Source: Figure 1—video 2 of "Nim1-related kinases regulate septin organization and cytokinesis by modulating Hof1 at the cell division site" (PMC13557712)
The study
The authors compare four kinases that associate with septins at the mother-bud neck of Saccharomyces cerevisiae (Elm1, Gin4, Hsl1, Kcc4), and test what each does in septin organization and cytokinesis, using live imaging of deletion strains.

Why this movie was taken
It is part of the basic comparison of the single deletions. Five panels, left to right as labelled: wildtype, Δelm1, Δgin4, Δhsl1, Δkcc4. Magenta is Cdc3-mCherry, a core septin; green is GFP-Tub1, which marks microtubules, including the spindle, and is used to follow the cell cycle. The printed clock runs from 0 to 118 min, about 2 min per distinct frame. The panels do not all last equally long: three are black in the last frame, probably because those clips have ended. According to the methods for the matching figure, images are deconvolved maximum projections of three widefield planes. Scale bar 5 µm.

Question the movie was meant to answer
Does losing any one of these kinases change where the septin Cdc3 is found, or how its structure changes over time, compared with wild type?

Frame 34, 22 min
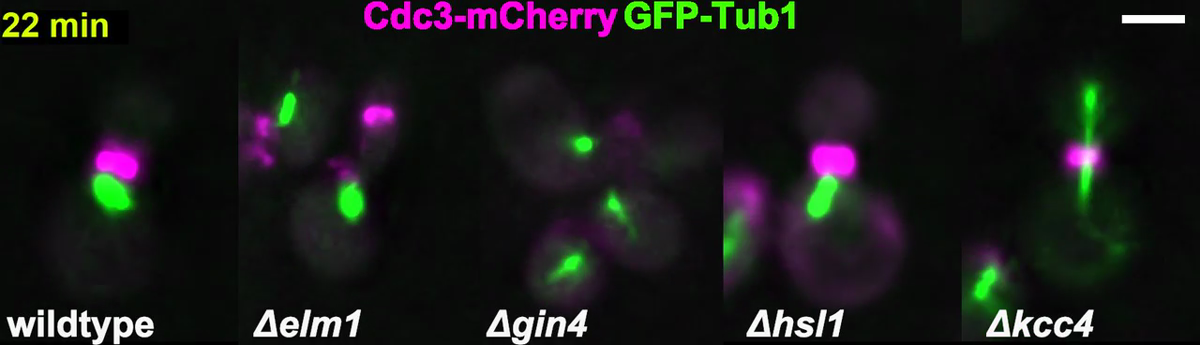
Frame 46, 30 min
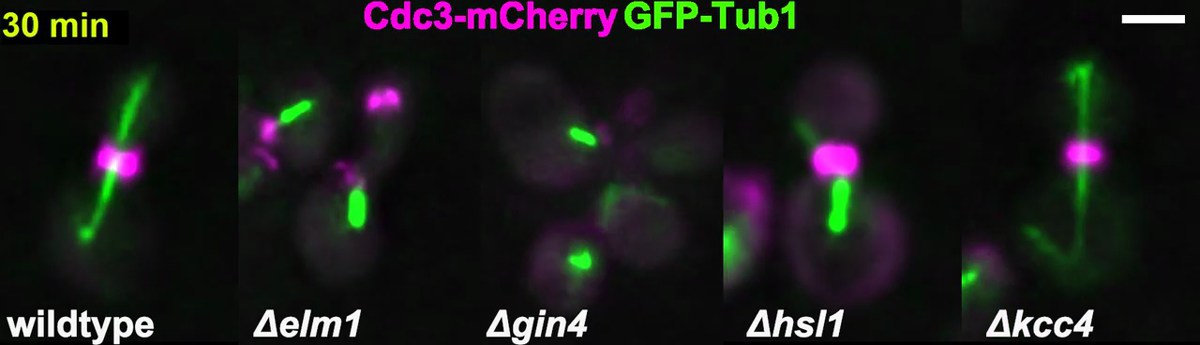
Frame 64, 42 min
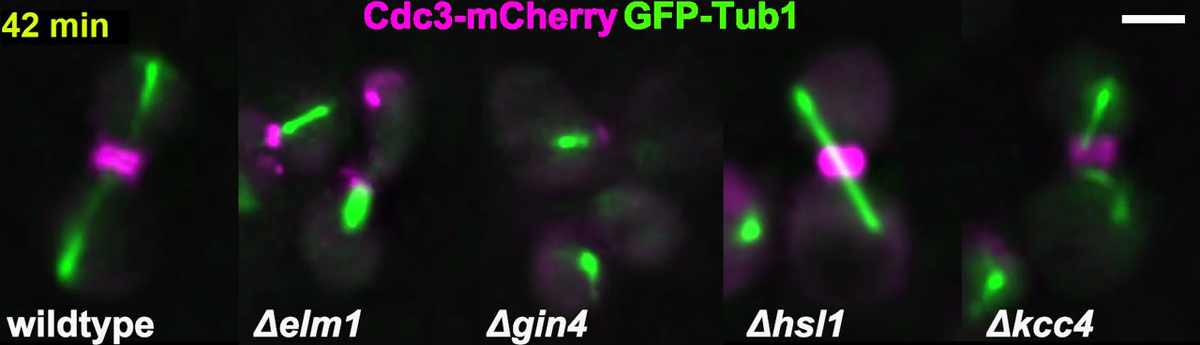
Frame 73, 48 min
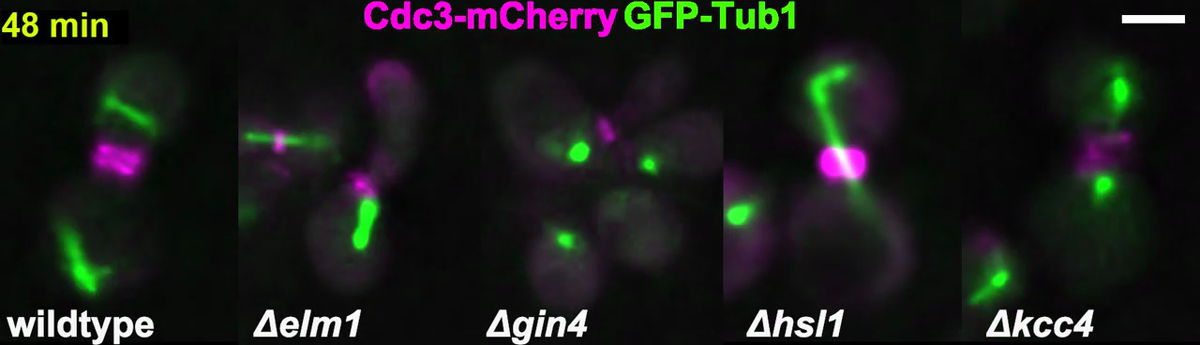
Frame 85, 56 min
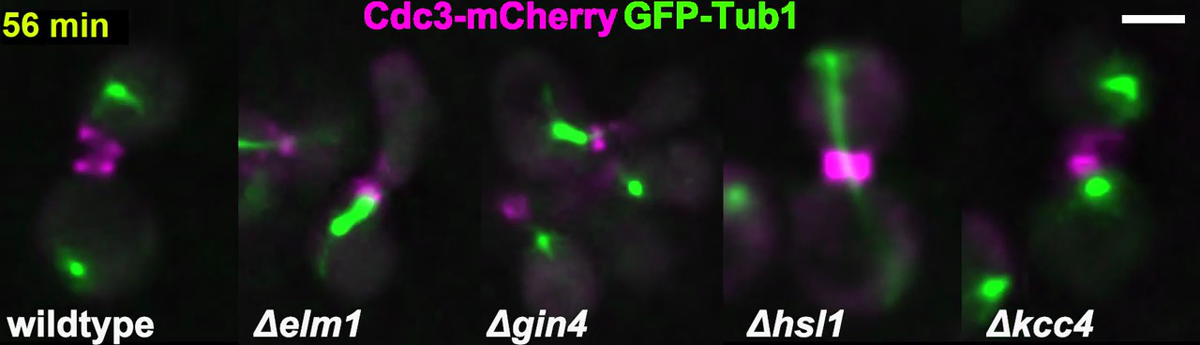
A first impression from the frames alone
Neck septins refill while the short spindle sits beside the neck, before anaphase. Seen: in Δelm1, a weak neck patch brightens from about 22 min to spindle crossing as bud Cdc3 spreads and fades. In Δgin4, a neck focus appears at 28 min and strengthens. The Δelm1 neighbour gains two neck spots beside its tubulin as its bud shell fades. In all three, the refilling site lies next to the spindle. Inference: a mitotic signal, a kinase carried by the spindle pole, microtubule contact, or seeding by retained septins could restore the neck without Elm1 or Gin4. Spindles normally sit near the neck, so proximity may be coincidental. Septin recovery before cytokinesis in such mutants may be partly known; the link to the spindle is the open part.

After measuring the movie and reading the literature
Septins return to the neck before anaphase
In three yeast cells lacking the kinase Elm1 or Gin4, a septin that had strayed into the bud built up again at the mother-bud neck while the spindle was still short, and in the two cells measured its timing did not follow how close the spindle was.

What is missing comes first. No cell in this movie was arrested, lost its spindle or had old septin marked, and the paper's figures could not be viewed. The cause of the effect is therefore untested.

Yeast without Elm1 or Gin4 are known to lose septin from the mother-bud neck to the bud cortex early in bud growth. Here the neck refills before anaphase in 3 of 3 cells that could be followed from a weak neck into anaphase: two Δelm1, one Δgin4. In the central Δelm1 cell the neck reads 57-83 from 4 to 20 min, 100 at 22 min, 185 at 50 min and 210 when the spindle crosses at 60 min, with several dips, while bud septin spreads and fades. In the central Δgin4 cell a focus appears at 28 min (57) and reaches 151-175 at 50-62 min. In the Δelm1 neighbour one neck spot rises from 189 to about 250 between 86 and 90 min; the other stays flat until about 96 min; the spindle passes the neck at about 102-104 min. Five other cells or cycles were undetermined. Sizes are approximate, since the movie is compressed and clipped, an old-ring remnant adjoins the Δelm1 neck, and wild-type necks are saturated.

The spindle link was tested in two cells. In the Δelm1 cell the spindle edge was 7-15 px from the neck while the neck was weak and 5-21 px during refill (r = -0.19). In Δgin4 r is +0.11, including one failed point. Closeness alone was not sufficient in the Δelm1 cell. Neck signal does go with spindle length (0.74, 0.72), as anything rising toward anaphase would; contact by thin microtubules, or contact plus mitotic state, is not excluded.

I favour, at about even odds, stage-dependent reassembly on septin left at the mother side. This rests on the report that mostly the daughter half leaves in elm1Δ and on the opposite bud and neck courses in Δelm1 (r = -0.89). In Δgin4 the relation is weaker (-0.50), and faint bud signal persists below my threshold, so the source of the returning septin is open.

The source paper reports the loss, scored at bud emergence, and plots neck Cdc3 around spindle break; passages read do not mention a pre-anaphase return. The nearest opened paper, PMC8656427, describes the loss step only in the passages read. The Longtine 1998 paper and Marquardt 2020 and 2024 could not be opened, so prior description is quite possible. Other movies carry no septin in the mutants. The next test is metaphase-arrested elm1Δ with and without nocodazole.

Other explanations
1. Spindle pole or microtubule contact drives refill, alone or together with mitotic state: about 15%. For: spindle near the neck in all three cells; neck signal goes with spindle length (+0.74, +0.72). Against: closeness during the weak-neck stage in one Δelm1 cell; r with distance -0.19 and +0.11 (the second includes a failed point); a faint Δgin4 neck patch at 114-118 min without a clear spindle beside it (1 dim cell). Edge distance does not measure contact of thin astral microtubules, so contact is not excluded.
2. Elapsed time only: slow refill made visible by a long pre-anaphase delay, no stage signal: about 15%. Not separable here.
3. Focus, field shift or old-ring overlap as main cause: about 15%. For: three planes 1 µm apart, dim moving Δgin4 cell, 11-px shift, remnant beside the Δelm1 neck, dips in the trace. Against: net 2-3 fold rise over 30-40 min in two cells, mostly before the shift in Δelm1.
4. Green bleed into magenta: about 3%. Against: tubulin was as bright and close when the neck was dim.
Source of the returning Cdc3 (bud transfer, cytoplasm, new synthesis) is a separate question and untested. Δelm1 (r = -0.89) fits transfer; in Δgin4 most of the rise follows the drop of the bud signal below threshold, but faint bud signal remains visible, so transfer is not excluded there either.

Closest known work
Nearest opened: PMC8656427 (passages), review; in elm1Δ mostly the daughter half of the hourglass mislocalises to the bud cortex. Same loss step; return not described in those passages. What may be left as new is only the timed pre-anaphase return in three cells.
PMC13557712 (source, passages): same movie; reports loss and late defects.
PMC12591035 (passages): in elm1Δ, Bni5-N-GFP partly delocalises with septins and moves to the bud tip after 28.5 min. Same loss step; return not mentioned there.
PMC2291192 (passages): Gin4-Shs1 association in mitosis and a Swe1-dependent G2/M delay in gin4Δ; context only.
PMC3343086 (passages): Dma proteins, Elm1 and septin stability; septins and Elm1 act on the spindle position checkpoint, the reverse direction.
Not opened: PMC2148136 (Longtine 1998, not available); Marquardt 2020 and 2024, cited by the source, not returned by searches. These are the likeliest places for a prior description.

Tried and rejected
Tests that came out against or empty:
- Spindle distance as driver: r = -0.19 and +0.11; not measured as edge distance in the neighbour; the Δgin4 value contains a failed point.
- Spindle length: +0.74 and +0.72, which goes with a stage or spindle role alike, and does not separate them.
- Monotonic rise: not found; dips in both central cells, and the neighbour's left spot is flat for about 18 min.
- Bud signal as sole source: only -0.50 in Δgin4; faint bud signal below my threshold remains.
- Other movies: no septin marker in the mutants.
Undetermined cells, not counted: upper-left Δelm1 neighbour, first cycle, already has a compact neck band at 12 min and its earlier state is unclear; Δelm1 central cell, second cycle, ends with septin still in the bud; Δgin4 second cycle, faint neck patch 55-62 without a clear spindle; lower-left Δgin4 bud, shell with tubulin close by and at most a small spot at its base before leaving focus; right-hand Δgin4 neighbour, septin and short spindle seen but not tracked.
Not run: photobleaching correction (bleaching would lower, not raise, the signal). Figure 1 could not be viewed.

